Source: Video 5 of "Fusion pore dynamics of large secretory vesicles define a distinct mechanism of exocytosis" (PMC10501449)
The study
The authors image cultured salivary glands dissected from third-instar Drosophila larvae, whose vesicles, several µm wide, carry adhesive "glue" proteins. After a vesicle fuses with the apical cell surface, an opening called the fusion pore connects it to the gland lumen. They test which proteins affect this pore.

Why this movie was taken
To compare single vesicles with and without myosin II perturbation. Top row: untreated wild type. Middle: Zipper-KD, RNAi knockdown of myosin II heavy chain. Bottom: Y-27632 (100 µM), a ROCK inhibitor that blocks myosin II recruitment. Left column: LifeAct-Ruby (magenta, F-actin). Middle column: Glue-GFP (green, vesicle cargo). Right column: merge. Images are super-resolution (SRRF) intensity projections. Each row has its own clock, mm:ss relative to fusion (second frame); frames are 16 s apart (15 s for Zipper-KD). Rows end at different times: 03:28, 04:45 and 05:52. The sequence plays twice; in the second run white curved lines outline the pore on the Glue-GFP panels, with a diameter note. Scale bars 1 µm.

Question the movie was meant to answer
How do the fusion pore, the F-actin signal and the vesicle cargo behave over time in each condition, and do the conditions differ?

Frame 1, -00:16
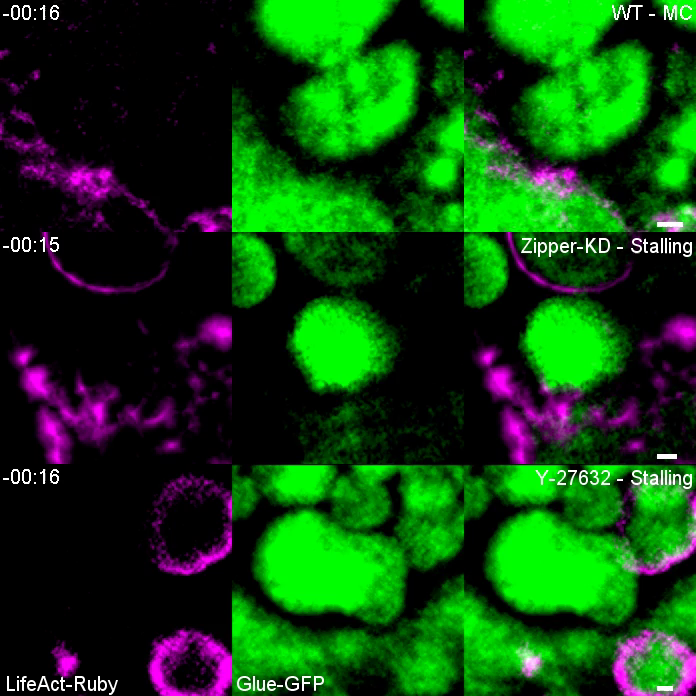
The larval salivary gland cell is about to secrete glue, and in all three rows the central vesicle is still sealed. Each vesicle is packed with Glue-GFP and has no LifeAct-Ruby around it. In the wild-type and Y-27632 cells, a dark, glue-free band separates it from the glue already in the lumen; the Zipper-KD vesicle sits right against patchy apical F-actin, and the lumen beyond holds little glue. LifeAct-Ruby marks the apical cortex most clearly in the wild type, as an irregular band along the lumen.

From earlier work on this gland, fusion opens a pore and apical lipid spreads into the vesicle membrane; an actin coat then assembles, and myosin II joins about 25 s later [PMC4686765]. Contraction folds the membrane and squeezes the viscous cargo out, which is the membrane crumpling that "MC" in the label stands for; knockdown of zipper nearly abolishes the folding [PMC10038153]. The experiment asks what happens to pore, coat and cargo when myosin is depleted or not recruited.

Neighbours in the perturbed cells offer a hint: rounded vesicles with F-actin coats and dimmer glue than the central vesicle, one in Zipper-KD and two in Y-27632. They have probably already fused, so actin can assemble without normal myosin activity; whether they are stalled cannot be judged from one frame.

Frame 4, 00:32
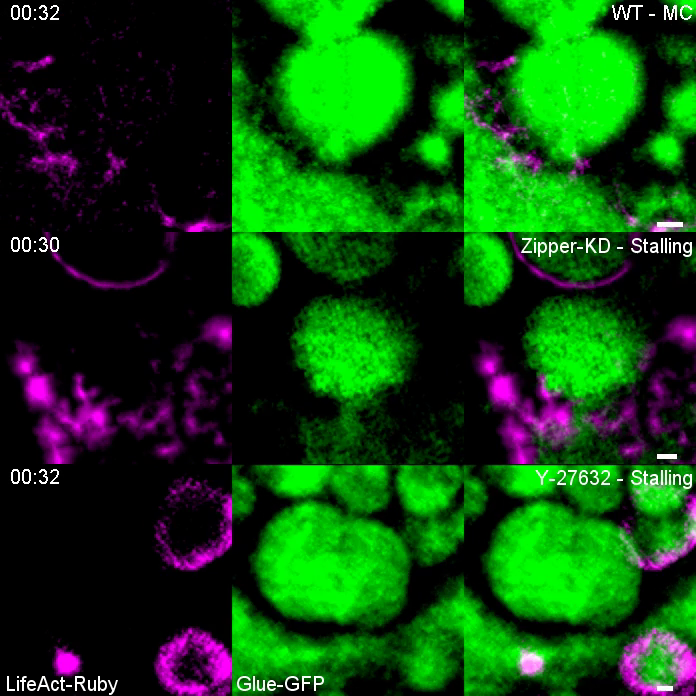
All three vesicles have fused with the apical surface, but none has yet built an actin coat; their pores are opening before any squeezing could begin. The wild-type vesicle becomes rounder and more uniformly bright with glue, then by 00:32 joins the lumen through a glue-filled neck flanked by LifeAct-Ruby patches, where the cortex had been denser. The authors' tracing puts this pore at about 0.6 µm at fusion and 1.2 µm by 00:32. Its brightening may reflect GFP relieved from acidity as the pore opens; other wild-type vesicles in this study also brighten at fusion, so a focus shift is less likely.

The Zipper-KD vesicle dims steadily from fusion onward and widens by about a tenth, while a faint glue bridge reaches the lumen. An unfused neighbour keeps its brightness, so this is not bleaching. Losing signal without shrinking suggests dilution by luminal fluid, with some outflow; in earlier work fused vesicles also expand slightly, probably as the mucin hydrates [PMC4686765].

The Y-27632 vesicle dims a little and fills out its two-lobed outline. Its pore is traced at its lumen-facing base from 00:16, but only a weak, narrow glue link is visible there. The neighbours' coated vesicles stay rounded and change little, consistent with stalling.

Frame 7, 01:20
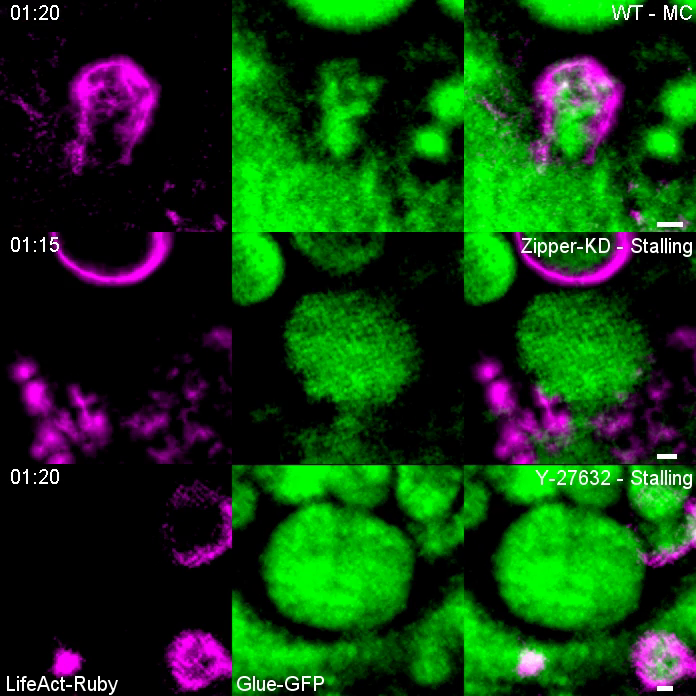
The wild-type vesicle opens its pore fully, then builds its actin coat and contracts, while the two perturbed vesicles remain uncoated. The authors' tracing gives its widest pore, 1.8 µm, at 00:48, when faint LifeAct-Ruby specks first dot the rim; by 01:04 the traced gap is only about 0.65 µm and the specks have become a thin, nearly continuous shell. The pore thus narrows as the coat forms. By 01:20 the shell is smaller, thicker and folded, and the glue is reduced to a ragged column. The glue had already drawn in from the shell at 01:04, probably because crumpled membrane fills the gap. This fits actomyosin squeezing, though myosin is not labelled.

The Zipper-KD vesicle keeps dimming and widens slightly, its glue bridge still open and its traced pore at its widest (1.2 µm at 01:15), so dilution and passive leakage remain likelier than squeezing. The Y-27632 vesicle rounds up with little glue loss, while its basal glue bridge brightens and broadens, so its pore is opening. By its scale bar it is about 1.7 times the wild-type width, so size as well as ROCK inhibition could delay its coat.

The neighbours are not simply stalled: the Zipper-KD neighbour's coat brightens about threefold, showing actin still assembles with myosin depleted, and the lower Y-27632 one loses nearly a third of its area, perhaps partly from a focus shift.

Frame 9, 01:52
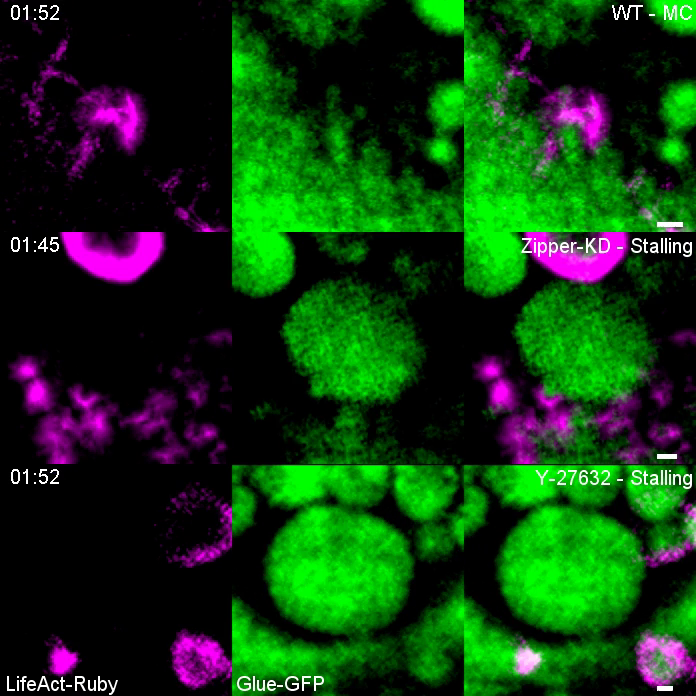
The wild-type vesicle finishes squeezing and starts taking its actin coat apart. By 01:36 the folded shell has collapsed into a small, dense LifeAct-Ruby horseshoe, still open toward the lumen with a short plug of glue in its mouth. By 01:52 the F-actin is dimmer and frayed, leaving a bright crescent on one side, and only a thin streak of glue remains. Most cargo therefore leaves within about 50 s of the coat forming. The fading probably reflects actin turnover, though part of the coat could have left the imaged planes.

Neither perturbed vesicle has a coat or shrinks. The Zipper-KD vesicle's dimming has largely levelled off while its faint glue bridge persists, as if early dilution is nearly complete. The Y-27632 vesicle barely changes.

In the Zipper-KD neighbour, the actin coat thickens mostly inward as its glue-filled core shrinks, with only slight outer narrowing. Continued polymerization, perhaps with residual myosin, could displace cargo without the folded collapse seen in wild type.

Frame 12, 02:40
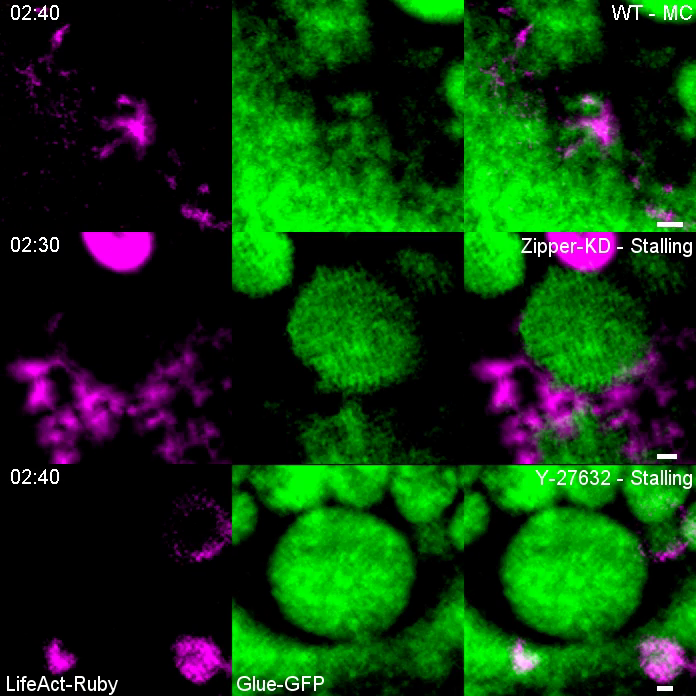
The wild-type cell is now dismantling the spent vesicle's coat. The LifeAct-Ruby horseshoe breaks into a thin, branched remnant by 02:08 and shrinks further by 02:24. The central glue streak has merged into the diffuse luminal signal, so squeezing is essentially over. At 02:40 the remnant looks more compact, with a little glue between its arms, perhaps luminal glue caught in folded membrane. Whether the pore has closed cannot be told here; the authors trace it only until 01:52.

In Zipper-KD, F-actin now lies along the central vesicle's lumen-facing flanks, converging on the narrow glue bridge. This may be the start of a coat spreading from the pore, or just apical cortex shifting against it. The vesicle barely narrows, and its bridge thins to its faintest at 02:15–02:30, while glue just beyond it becomes more evident, consistent with slow leakage. The neighbour's actin now looks solid, its visible core gone, though drift out of view could contribute.

The Y-27632 vesicle remains full and uncoated although its pore is clearly open: a glue bridge between 1 and 2 µm wide by the scale bar now joins its base to the lumen. An open pore alone therefore does not empty it. The lower coated neighbour keeps shrinking as its glue core disappears, so cargo may leave slowly under the inhibitor, unless the vesicle is drifting out of the imaged planes.

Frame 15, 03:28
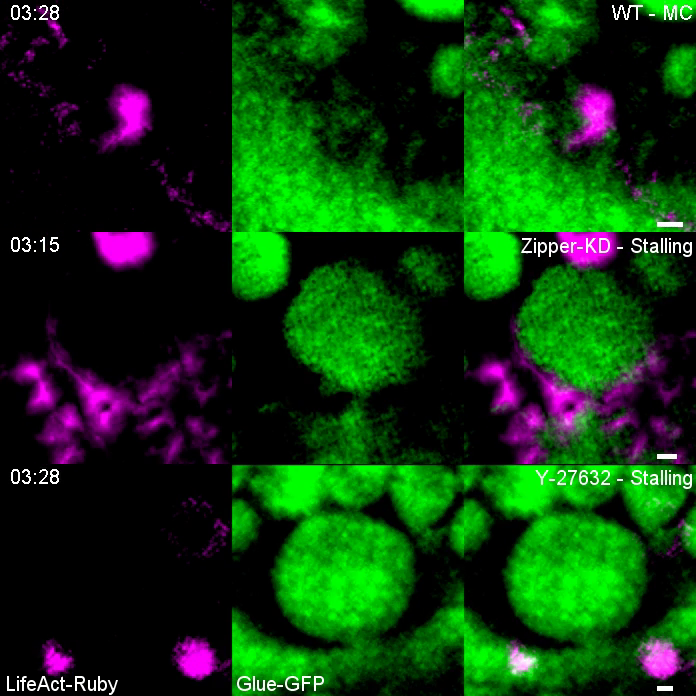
The wild-type cell gathers what is left of the spent vesicle into a compact, F-actin-rich body. The thin arms thicken from 02:56 and by 03:28 have merged into a dense, bean-shaped mass with a short tail toward the lumen. LifeAct-Ruby therefore recovers after its dip, through new polymerization or compaction; another wild-type vesicle in this study dims and rebrightens in the same way, so movement back into the imaged planes is a less likely explanation. The glue between the arms is gone, so this is probably actin around crumpled, emptied membrane; whether the pore has closed is still unclear.

In Zipper-KD, a thin F-actin strand persists up one flank of the central vesicle but hardly advances, so a coat spreading from the pore side is only a possibility. The vesicle stays full-sized and its narrow, dim glue bridge persists. A small actin ring sharpens beside the bridge, but its glue-poor centre argues against it being the pore.

The Y-27632 vesicle remains full and uncoated, with its pore open: the authors mark its widest diameter, 1.5 µm, at 03:12, and the glue bridge is continuous. Its upper neighbour's coat fades while the lower one condenses into a smaller, denser mass, so actin still turns over without normal ROCK activity.

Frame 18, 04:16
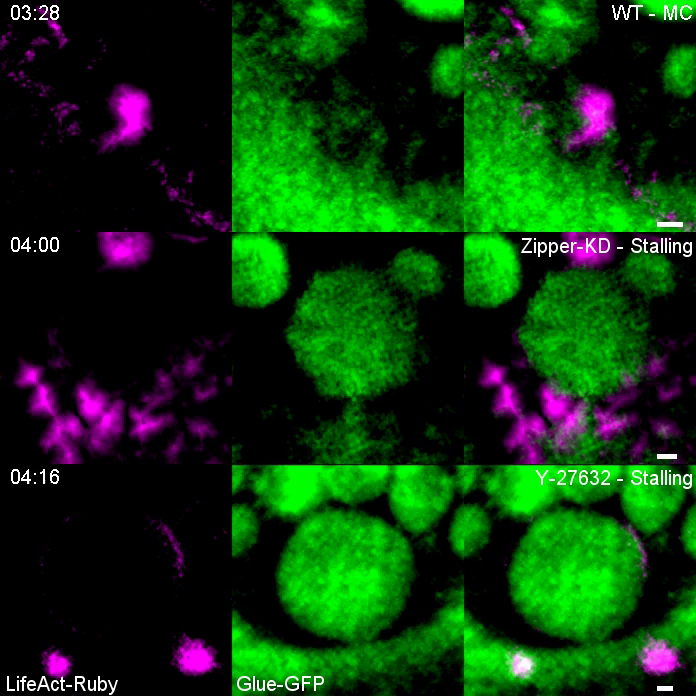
The Y-27632 cell finally starts to coat its central vesicle with actin, about four minutes after fusion, versus under a minute in wild type. Faint LifeAct-Ruby appears on one flank at 04:00 and by 04:16 forms a thin arc along the rim, with a few specks on the opposite side. Recruitment is therefore late and patchy but not abolished. The vesicle stays full and rounded, with no folding and only slight glue dimming, so actin assembly has not yet been converted into squeezing, as expected if ROCK inhibition keeps myosin II away.

In Zipper-KD, the actin strand on the vesicle's flank fades, which weakens my reading of a coat spreading from the pore. The small actin ring is lost into clumps beside the narrow glue bridge, which becomes clearer and continuous with luminal glue. The pore thus probably remains open while the vesicle keeps nearly its full size. The neighbour's actin mass shrinks and dims, through turnover or drift.

The wild-type row has ended and holds its last image.

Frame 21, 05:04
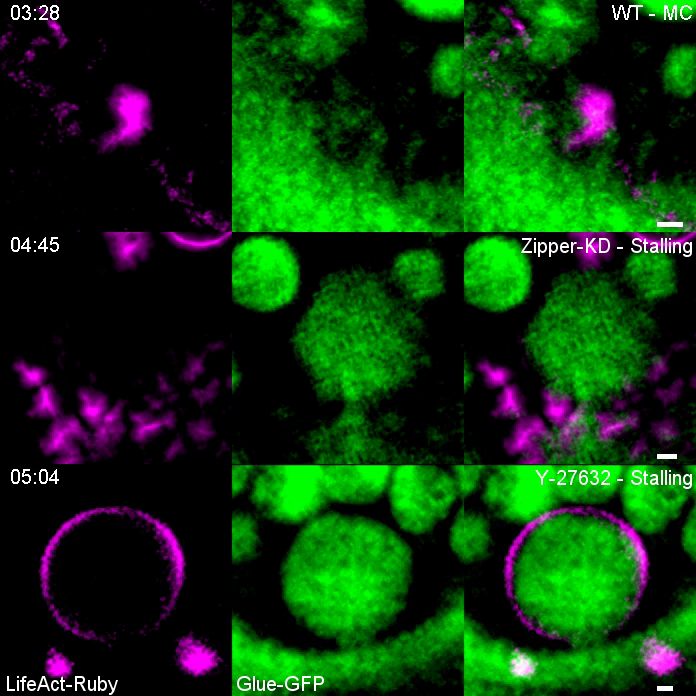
The Y-27632 cell completes the actin coat it had only begun. The LifeAct-Ruby arc spreads around most of the rim by 04:32 and then brightens into a thin shell, open only toward the lumen, where the glue-filled pore stays open. From first specks to a nearly continuous shell takes about 45 s (04:00 to 04:48), slower than the roughly 16 s in wild type, though on a larger vesicle; the four-minute delay still lies mainly in initiation. The shell keeps its full diameter, smooth and unfolded. Its glue dims modestly and draws in slightly from the actin, suggesting some leakage or membrane between cargo and coat, but not squeezing. This is what losing myosin II recruitment should do: actin assembles without contraction.

The Zipper-KD vesicle ends its record at 04:45 still large and uncoated, its glue bridge continuous and slightly broader, so the pore probably stays open. A different vesicle at the edge of view gains a strong actin arc, again showing coats can form with myosin depleted.

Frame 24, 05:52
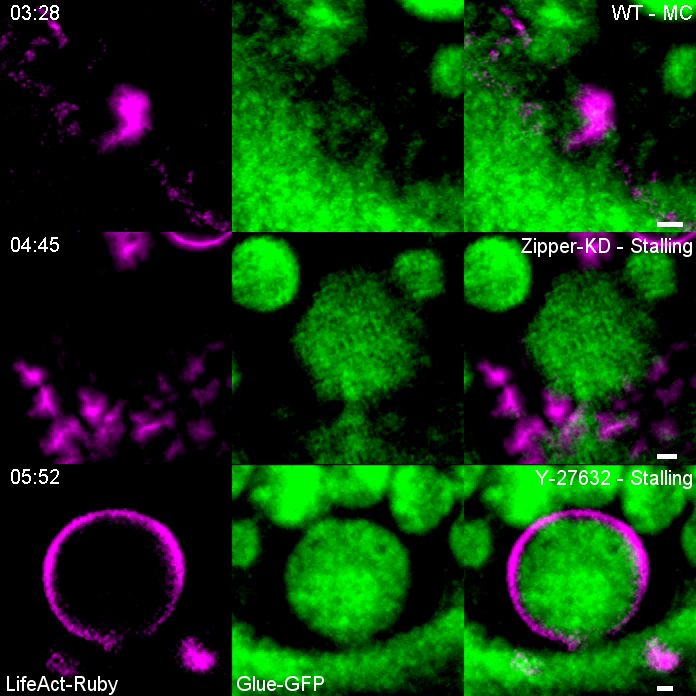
The Y-27632 cell keeps adding F-actin to a coat that does not contract, so its vesicle ends the record stalled, nearly six minutes after fusion. The LifeAct-Ruby shell brightens and thickens from 05:04 to 05:52, while its outer diameter changes by only about 2% and it stays smooth. The glue core narrows only slightly, so the growth is mainly inward, perhaps as actin polymerizes against the vesicle membrane and displaces a little cargo. Wild type had folded and largely emptied its vesicle within about 50 s of coating. Actin assembly alone therefore does not replace squeezing here, consistent with failed myosin II recruitment. The larger vesicle may also slow expulsion, and untreated wild-type vesicles in this study sometimes stall in a smooth coat too, so this one vesicle cannot prove the drug's effect.

The coat now reaches the pore region, with a small F-actin clump on one side of the remaining gap. A dimmer glue bridge still reaches the lumen, so the pore has probably not sealed. A compact F-actin body at the lumen, probably the remnant of an older vesicle, loses over half its signal, so disassembly also continues under the inhibitor.

The other two rows hold their last images.

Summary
The larval salivary gland secretes glue by fusing large vesicles with the apical surface, then squeezing their viscous cargo out through a pore. At -00:16 the three central vesicles are sealed, glue-filled and uncoated. In wild type, a glue-filled neck joins the lumen by 00:32, and F-actin surrounds the vesicle by 01:04. The coat folds by 01:20, and most glue is gone by 01:52. F-actin then fragments around 02:08–02:40 and regathers into a compact body by 03:28, probably around crumpled, emptied membrane.

The Zipper-KD vesicle dims and swells after fusion, then stays large, without a complete coat, and connected to the lumen by a glue bridge until 04:45. The Y-27632 vesicle rounds up and stays full although its pore is visibly open from about 01:20. Its coat begins around 04:00, surrounds most of the rim by 04:48 and thickens by 05:52, but never folds. Myosin II is not imaged; in earlier work zipper knockdown nearly abolishes membrane crumpling [PMC10038153]. These outcomes suggest that contraction, rather than fusion, an open pore or actin assembly alone, drives rapid emptying.

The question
Actin and cargo clearly differ: wild type coats, folds and empties its vesicle (01:04–01:52); Zipper-KD loses signal without collapsing; Y-27632 builds a smooth coat around retained glue (04:16–05:52).

The pore differs more in timing than in width. The outlined replay prints maximum diameters of 1.8 µm in wild type (00:48), 1.2 µm in Zipper-KD (01:15) and 1.5 µm in Y-27632 (03:12). The wild-type pore widens from about 0.6 µm, narrows to about 0.65 µm by 01:04 as the coat forms, and is traced only until 01:52. The Zipper-KD pore is traced at a broadly steady width to 04:45; the Y-27632 pore widens over three minutes and is still open at 05:52. Closure is not resolved in any row. The drawn Y-27632 gap measures nearer 2.6 µm with its row's scale bar, so sizes between rows need caution. One vesicle per condition, of unequal size, limits comparison; the study's Video 3 also shows an untreated wild-type vesicle that stalls in a smooth coat.

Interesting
1. Coating starts after about four minutes in Y-27632 and is incomplete throughout Zipper-KD, although neighbours have coats. ROCK–myosin activity might help trigger actin assembly, but untreated vesicles in Video 3 can also coat late (a stalled one from about 01:36), so vesicle size or pore state might set the delay. Confidence is low. Test: image a Rho sensor with LifeAct in many size-matched vesicles, including acute drug washout.

2. The Zipper-KD vesicle widens by roughly a fifth as it dims (-00:15 to 01:15), while an unfused neighbour keeps its brightness. If it is spherical, its volume nearly doubles, suggesting fluid entry dilutes the glue. Expansion after fusion is normal here and was attributed to mucin hydration [PMC4686765], so myosin loss may only leave it unopposed. Confidence is moderate; refocusing or flattening could contribute. Test: put a fluorescent dextran in the lumen and measure volume in 3D.

3. Actin rings become solid masses in a Zipper-KD neighbour (by 02:30) and the lower Y-27632 neighbour (by 02:40), whose visible area falls to about a quarter by 04:16 as its glue disappears. Inward polymerization or residual contraction might displace cargo slowly without normal myosin activity. Confidence is low to moderate, given possible drift. Test: track whole vesicles in 3D and add an Arp2/3 inhibitor after coating.

